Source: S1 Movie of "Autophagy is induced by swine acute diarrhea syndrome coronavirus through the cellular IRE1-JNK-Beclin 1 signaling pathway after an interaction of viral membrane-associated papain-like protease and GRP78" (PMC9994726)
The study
The authors infect cultured cells and piglets with SADS-CoV and examine how the virus and the host cell's autophagy machinery affect each other, using drugs, gene knockdown, viral protein expression and microscopy.

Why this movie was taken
To follow autophagy live in infected cells. Vero E6 cells were transfected with a GFP-RFP-LC3 plasmid for 12 h, infected at an MOI of 1, and imaged after 1 h of virus absorption (the methods section instead says 24 h and MOI 0.1). LC3 marks autophagosomes. GFP (green) is quenched in acidic compartments while RFP (red) is more stable, so a structure with both signals looks yellow and an acidified one looks red. One merged confocal panel; the virus itself is not labelled. A separate movie shows mock-infected cells. Frame interval and scale are not given and no clock is printed. The ApowerEdit logo is from editing software; the blocks and streaks of colour in the last frame look like video corruption.

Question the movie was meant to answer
How do the distribution and colour of the LC3 reporter behave over time in infected cells?

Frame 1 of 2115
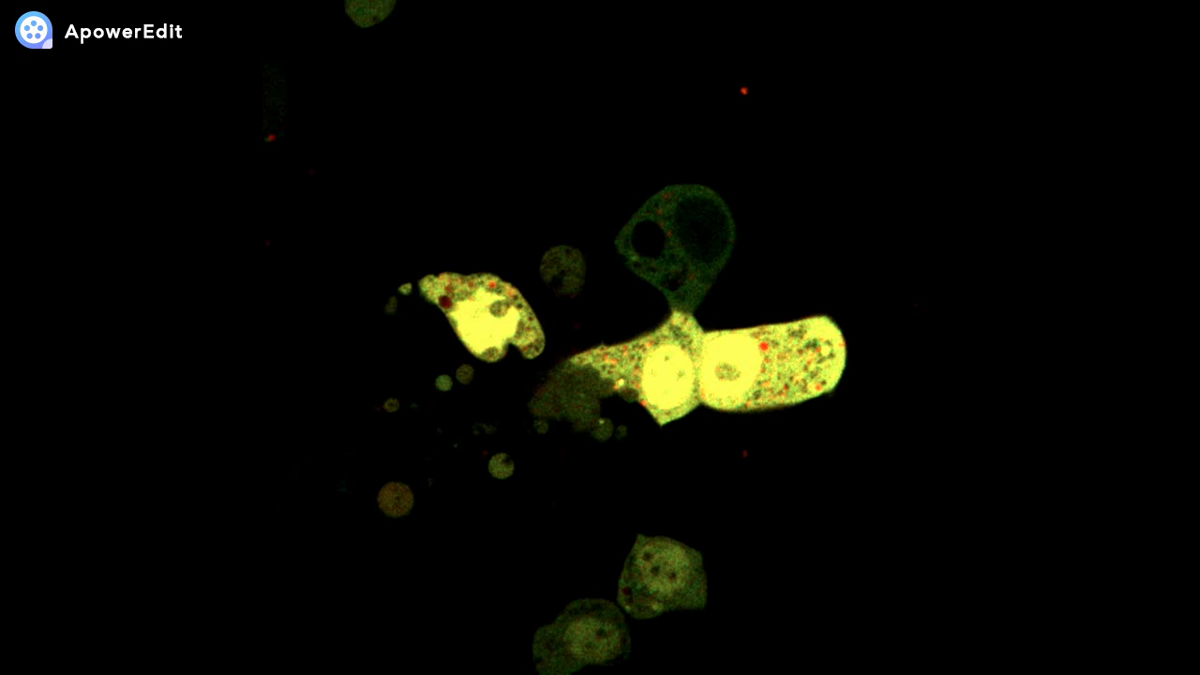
Vero E6 cells, a monkey kidney line, are carrying LC3 fused to GFP and RFP, so the movie can follow both autophagosome formation and acidification. Normally LC3 is soluble in cytosol and nucleus; when autophagy starts, it is lipidated and attached to the growing double membrane that encloses cargo. Fusion with lysosomes then acidifies the compartment, quenching GFP while RFP persists. The experiment asks whether SADS-CoV infection makes more LC3 puncta, and whether they mature or stall before acidification.

At this start, most LC3 is still unconjugated: both fluorophores fill the cytoplasm and most nuclei, sparing patches that are probably nucleoli. Yet autophagy is not at zero. The two strongly expressing, adjoining cells already hold about twenty small RFP-dominant puncta, consistent with acidified autolysosomes, and only a few bright spots carrying both signals. Diffuse LC3 in these cells is close to the display ceiling, especially in the right one, so some dual-signal autophagosomes could be hidden. The dark round gaps are probably unlabelled vesicles or vacuoles. The dim neighbour above contains two large cavities, probably its nucleus and a vacuole, and is relatively rich in GFP, as expected if it has only begun to express the reporter. An irregular, shrunken cell, expressing almost as strongly as the pair and packed around an LC3-filled nucleus, and scattered round bodies suggest some cells are stressed or dying. If imaging began about an hour after virus addition, transfection stress is a likelier cause than infection. This is therefore a baseline with flux already under way.

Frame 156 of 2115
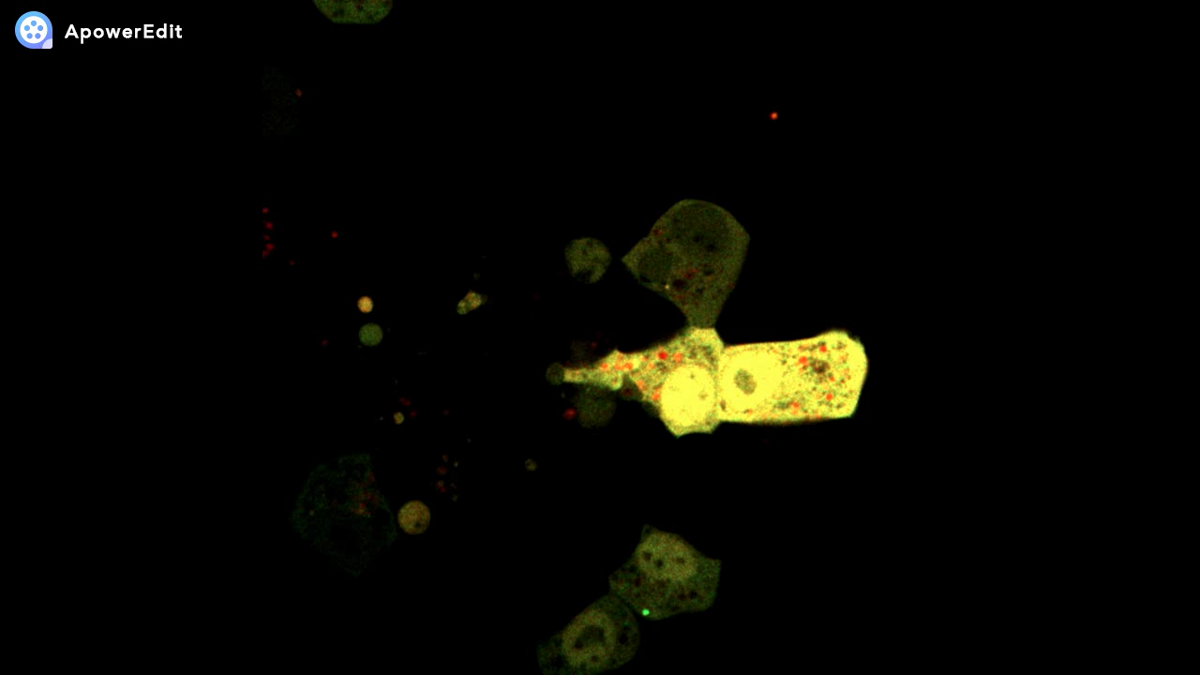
Autophagosomes are still reaching acidic compartments: the two bright adjoining cells keep roughly twenty RFP-dominant LC3 puncta throughout, and the area these cover about doubles early, then levels off. Autolysosomes are probably swelling or accumulating undigested content, although movement through the confocal plane could contribute. Few structures stand out in both signals, so there is no clear sign of a block before acidification.

The shrunken, strongly expressing cell breaks up within about the first 25 frames, leaving fragments, which supports the suspicion that it was dying. The left cell of the pair survives, its ragged, bleb-covered end drawn into a narrow process.

The dim neighbour behaves like a cell that has just switched on the reporter. Its RFP more than doubles while GFP holds nearly steady, probably because RFP matures more slowly; being cytosolic, this does not report acidification. LC3 also fills its nucleus, from about a fifth to two-thirds of the cytoplasmic level, and its second cavity fills in parallel from nothing. Their outlines and the small vacuoles around them stay sharp, so this is not loss of focus. Slow entry of new LC3 into the nucleus fits, and nuclei of newly appearing mock-infected cells also start dark and fill. The second cavity may therefore be a micronucleus or nuclear lobe, or a leaky vacuole. Dual-signal spots appear near its nucleus around frames 33-49 and RFP-dominant puncta collect nearby afterwards, an order that fits maturation.

A faint flat cell with RFP puncta has also emerged, either newly expressing or settling into focus. Without virus labelling, none of this can yet be assigned to infection.

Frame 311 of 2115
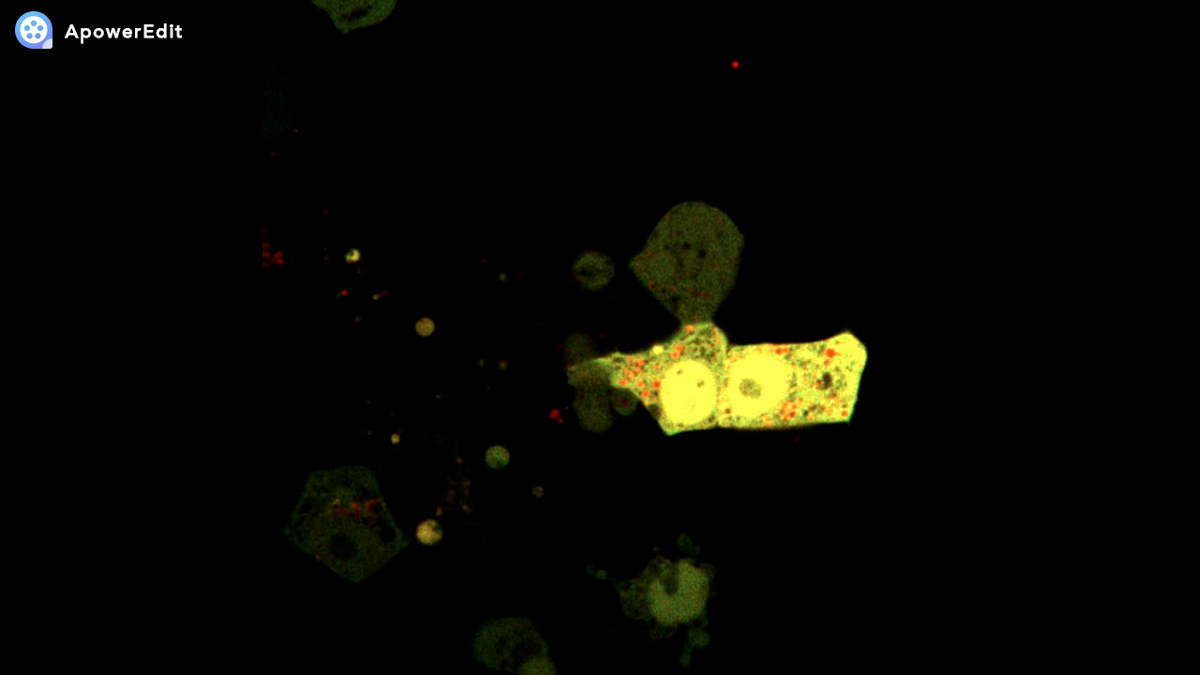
One of the dimmer cells below the bright pair dies. It stays polygonal for most of the interval and separates from its neighbour, then within a few images around frames 270-310 it rounds, blebs and shrinks around a prominent LC3-filled nucleus, shedding small bodies. This looks like apoptosis, but without a death or virus marker, neither the pathway nor the cause is known. It held few RFP puncta; its GFP-only spot, possibly an aggregate or a non-acidified structure, came and went before the collapse. Similar GFP-only spots flicker in the mock-infected cells, so they are not peculiar to infection.

The bright pair survives with abundant RFP-dominant puncta of mixed size and no consistent change in number, so acidification continues. An occasional spot with both signals in the left cell is too isolated to indicate a block.

The flat cell's diffuse LC3 brightens steadily, which fits a newly expressing cell. Its RFP puncta stay clustered beside the nucleus, where dynein commonly brings autolysosomes together. In the dim neighbour, LC3 finishes filling the nucleus and the second cavity until both nearly match the cytoplasm, while small dark vacuoles remain crisp. That is equilibration of the soluble reporter rather than a focus change.

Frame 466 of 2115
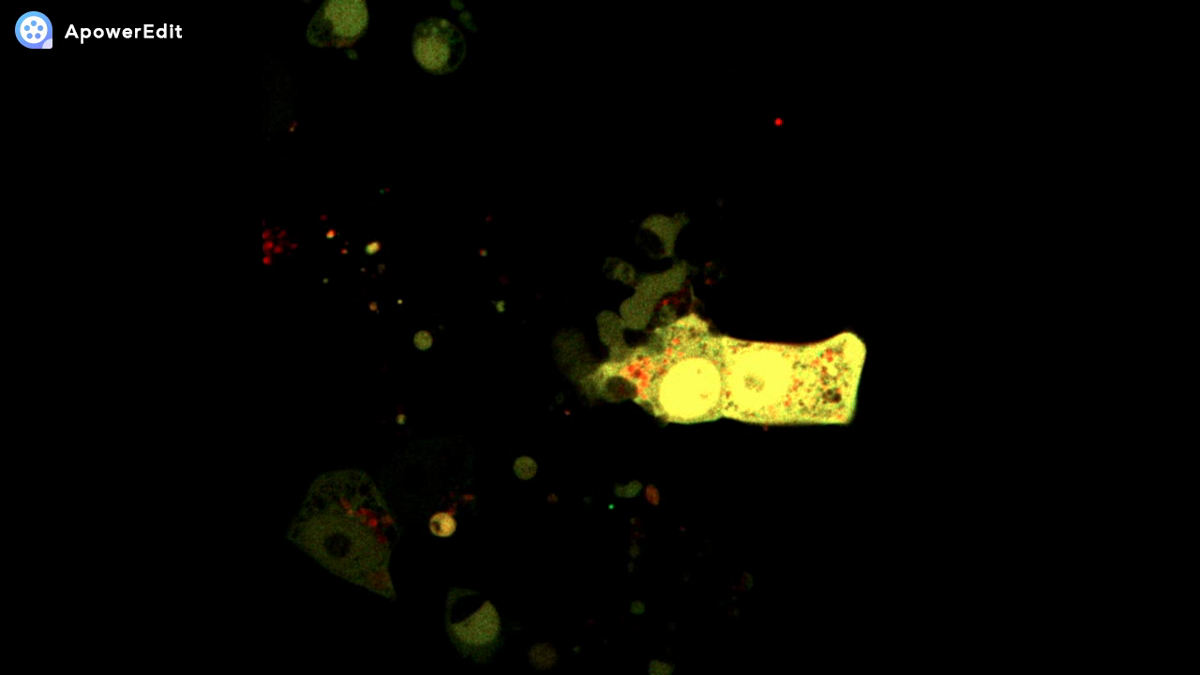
Low-expressing cells are now dying across the field. The dim neighbour attached to the bright pair stays smooth for most of the interval, then rounds up abruptly, shows a distinct nucleus again and within a few images breaks into lobes, leaving RFP puncta near its old contact with the left cell. A cell at the upper edge blebs and condenses around its LC3-filled nucleus, and the low cell near the flat one sheds blebs and rounds beside a large vacuole. These collapses look apoptotic, and none followed a visible build-up of dual-signal puncta. The first cell to break up was a strong expresser, so reporter load cannot be dismissed; infection and general transfection stress also remain possible.

The flat cell reacts to the rounded one. It pushes out a process that bridges to it around frame 433, then pulls back, leaving a strand on the rounded cell, and soon a round RFP-rich body sits in the flat cell's tip. It has probably bitten off a piece and begun acidifying it, although the bridge was brief and only one plane is seen.

One of two adjacent bodies near the first corpse turns RFP-dominant while the other does not: RFP more than doubles as GFP falls by about a third, so the body is probably condensing as well as acidifying. Either an unlabelled cell engulfed it or its own interior turned acid; neither would be autophagy.

In the left bright cell, RFP puncta cluster beside the nucleus and a dark rounded compartment sits at its edge. Acidification continues in both bright cells.

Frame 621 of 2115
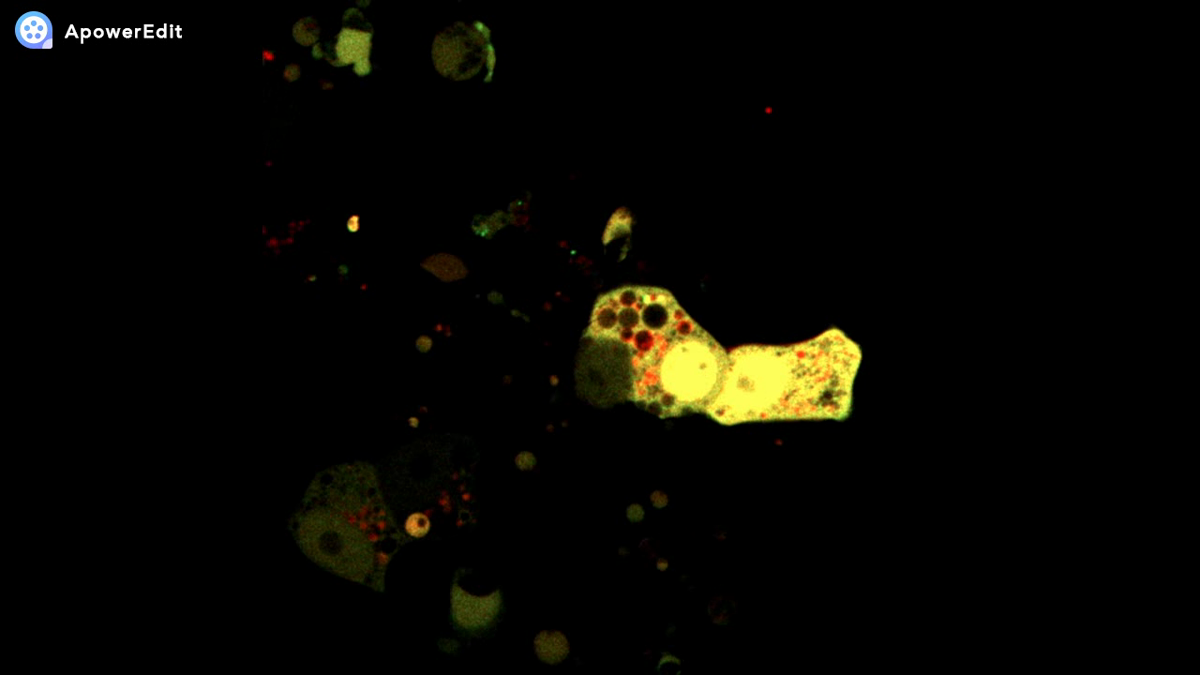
The left bright cell becomes heavily vacuolated beside its dead neighbour. As the corpse's lobes pull away, break up and dwindle, round compartments appear within a few images along the side that touched them, then persist and enlarge. Several have RFP-dominant rims or contents, so they have probably fused with lysosomes or autolysosomes and acidified; the largest excludes both fluorophores. A large body with weak, diffuse LC3 presses into the cell's edge, perhaps a corpse lobe or an overlapping dim cell.

Corpse uptake would explain the location, since the right bright cell, with similar expression, makes no such vacuoles, and epithelial cells elsewhere do engulf dead neighbours [PMC5712531]. Swollen endolysosomes from infection or stress are an alternative: Vero E6 cells infected with another coronavirus form large virus-filled vacuoles [PMC9781122], but the virus is unlabelled here.

Dying cells also change pH as a whole. One rounded cell at the upper edge loses about half its GFP while RFP rises, in nucleus and cytoplasm together; its nuclear outline then dissolves and GFP partly recovers. Autophagosomes cannot explain that. The cell probably acidified and then exchanged contents with the medium as its membranes failed. The RFP-dominant body near the first corpse likewise regains some GFP. The other upper cell keeps condensing and shedding bodies.

The left cell's ragged process gives way to a broad, smooth lobe, so it is not fragmenting. Juxtanuclear RFP puncta persist, and one or two bright spots with both signals last among the vacuoles, too few to suggest blocked acidification.

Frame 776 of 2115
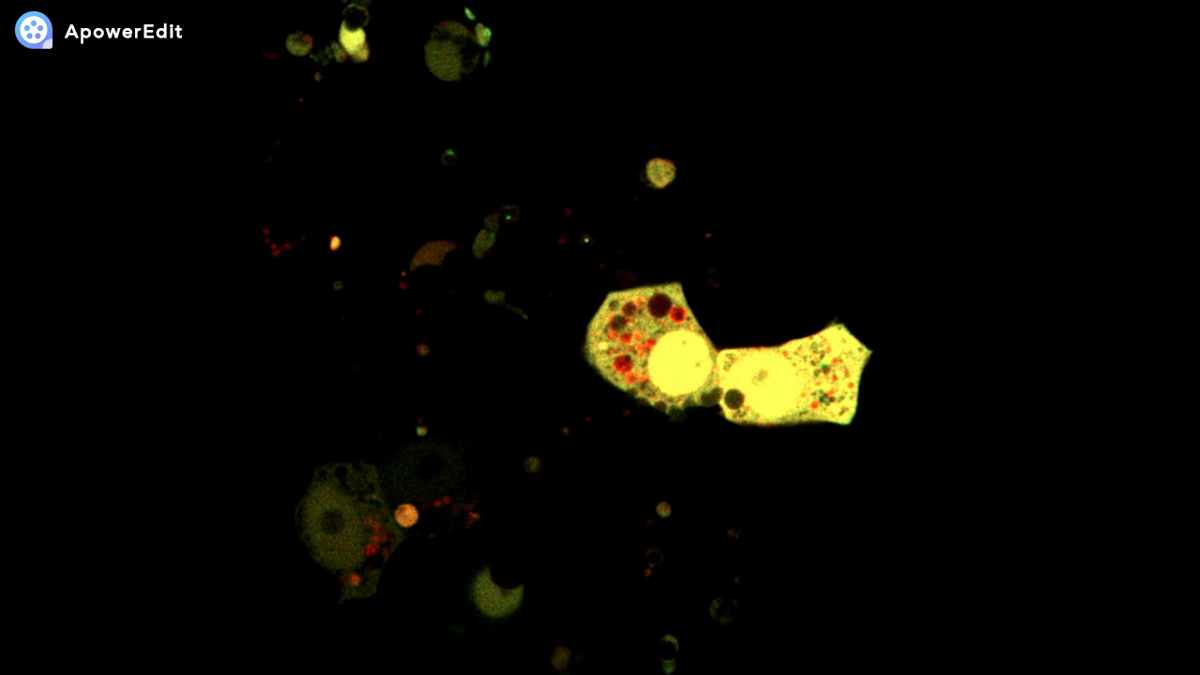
Corpse uptake now has firmer support. Small, weakly LC3-filled bodies, probably pieces of the dead neighbour, collect under the left bright cell and reach its junction with the right one. One wedges into the junction, and by the next image or so, near frame 765, a round compartment with the same weak LC3 content sits inside the right cell, ringed by cytoplasm, while a second piece moves up to the junction. This suggests engulfment, though one confocal plane cannot exclude an indentation. It also shows that vacuoles follow contact with debris.

The large dim body at the left cell's edge disappears abruptly early on, and the cell spreads smoothly into its place. It leaves no matching compartment inside the cell, so it probably detached or left the focal plane and was not engulfed.

The left cell's vacuoles persist but are now generally fewer and smaller. The largest, formerly empty of LC3 signal, gains dim RFP, and another fills strongly with RFP, consistent with fusion with autolysosomes and acidification. Together such compartments raise the pair's RFP-dominant area well above its earlier level, with little change in the number of puncta. The second body near the first corpse now also turns RFP-dominant, its GFP halving within a few images, so corpses keep acidifying one by one.

Dual-signal spots still rarely stand out, so nothing suggests a maturation block, although the right cell's cytoplasm is now bright enough to hide some.

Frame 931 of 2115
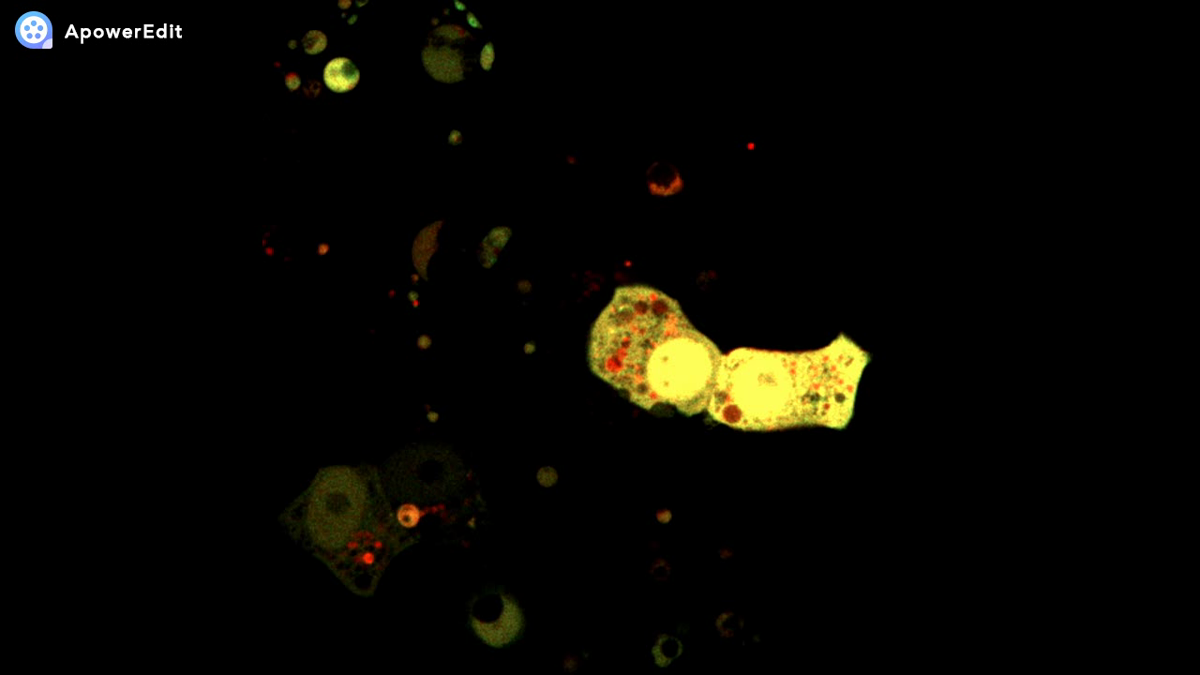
The right bright cell is now processing what it appears to have taken up. A second compartment appears inside it early on, just as the second piece of debris vanishes from the junction. RFP first gathers at their rims, and by the end the larger is filled with RFP and little GFP. That fits fusion with autolysosomes or lysosomes and acidification, and makes a surface indentation unlikely. LC3 attached directly to the phagosome membrane could also contribute.

A piece of the dead neighbour lying above the pair gives a clearer acidification sequence. It loses about three-quarters of its GFP within some ten images while RFP falls only by about a third, then its RFP settles into a lasting crescent around a dark space that was already forming. This would report corpse acidification, not autophagic flux. Digestion inside an unlabelled engulfing cell is likely, but a dying cell in this field also lost GFP as a whole, so engulfment is not required.

The left cell's largest vacuoles shrink while RFP-rich ones persist, suggesting ongoing resolution. The flat cell spreads a broad lobe, and its RFP puncta shift from one side of the nucleus into it, so it is alive and moving its autolysosomes. A fainter flat cell beside it, also holding RFP puncta, is visible throughout. Dual-signal spots rarely stand out, leaving no sign of blocked maturation.

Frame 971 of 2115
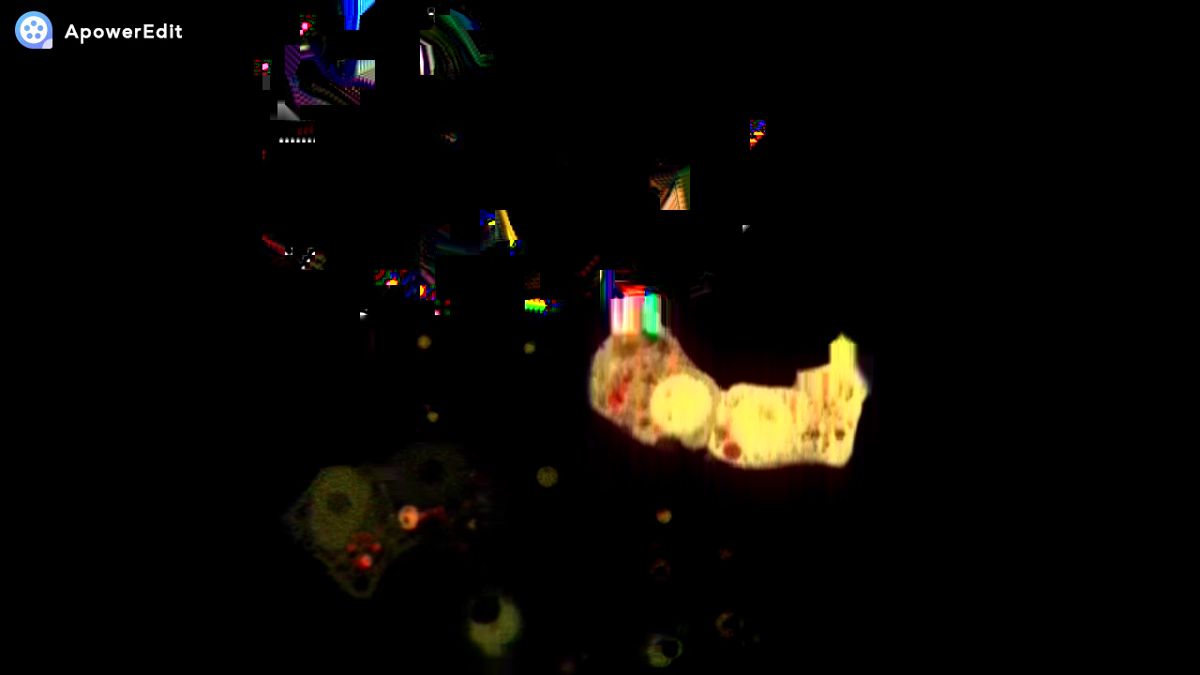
No change in autophagy can be read from this interval, because video corruption sets in almost at once and alters both cell shape and the apparent GFP:RFP ratio. The bright pair's paler cytoplasm and the right cell's smeared RFP puncta therefore do not show lost acidification or fewer autolysosomes. The pair appears to slide steadily away from its upper debris while the flat cell stays put. That is not migration: the pair moves at a constant rate with its nuclei and vacuoles in an unchanged pattern, whereas crawling cells would be expected to change shape and shuffle their vesicles.

The right cell's RFP-rich compartment and the flat cell's juxtanuclear RFP puncta remain recognisable, but the flat cell stops changing altogether, which living cells in this movie never did. These are carried-over image data, so they give no support for continued acidification. The crescent-shaped digesting body and the upper dying cells are obliterated by the corruption, which says nothing about clearance. The absence of a visible maturation block is supported only up to the previous note.

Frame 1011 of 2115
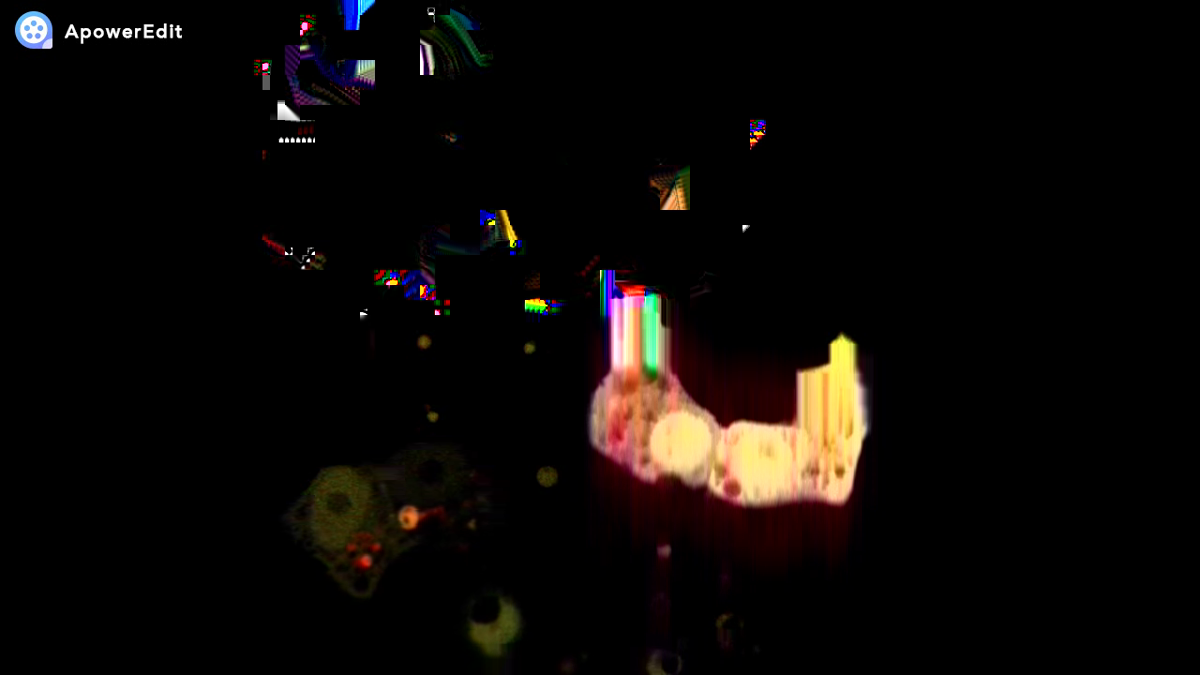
Nothing about the cells' autophagy can be read from this interval. The bright pair moves steadily downward, but the detached debris below moves by almost the same distance, while the flat cell and the vacuolated rounded cell stay fixed. Crawling cells would not carry separate debris in step with them, and the pair's upper ends are being drawn out into straight streaks, which further rules out migration.

The pair's paling and the RFP haze spreading into cell-free space are also corruption, not loss of GFP quenching or release of LC3. The right cell's RFP-rich compartment keeps its place beside the nucleus, and the flat cell's puncta do not rearrange at all. This stillness again reflects carried-over image data, so it cannot show that acidification continues or that the cells survive. Whether autophagosome maturation later stalls remains untested here.

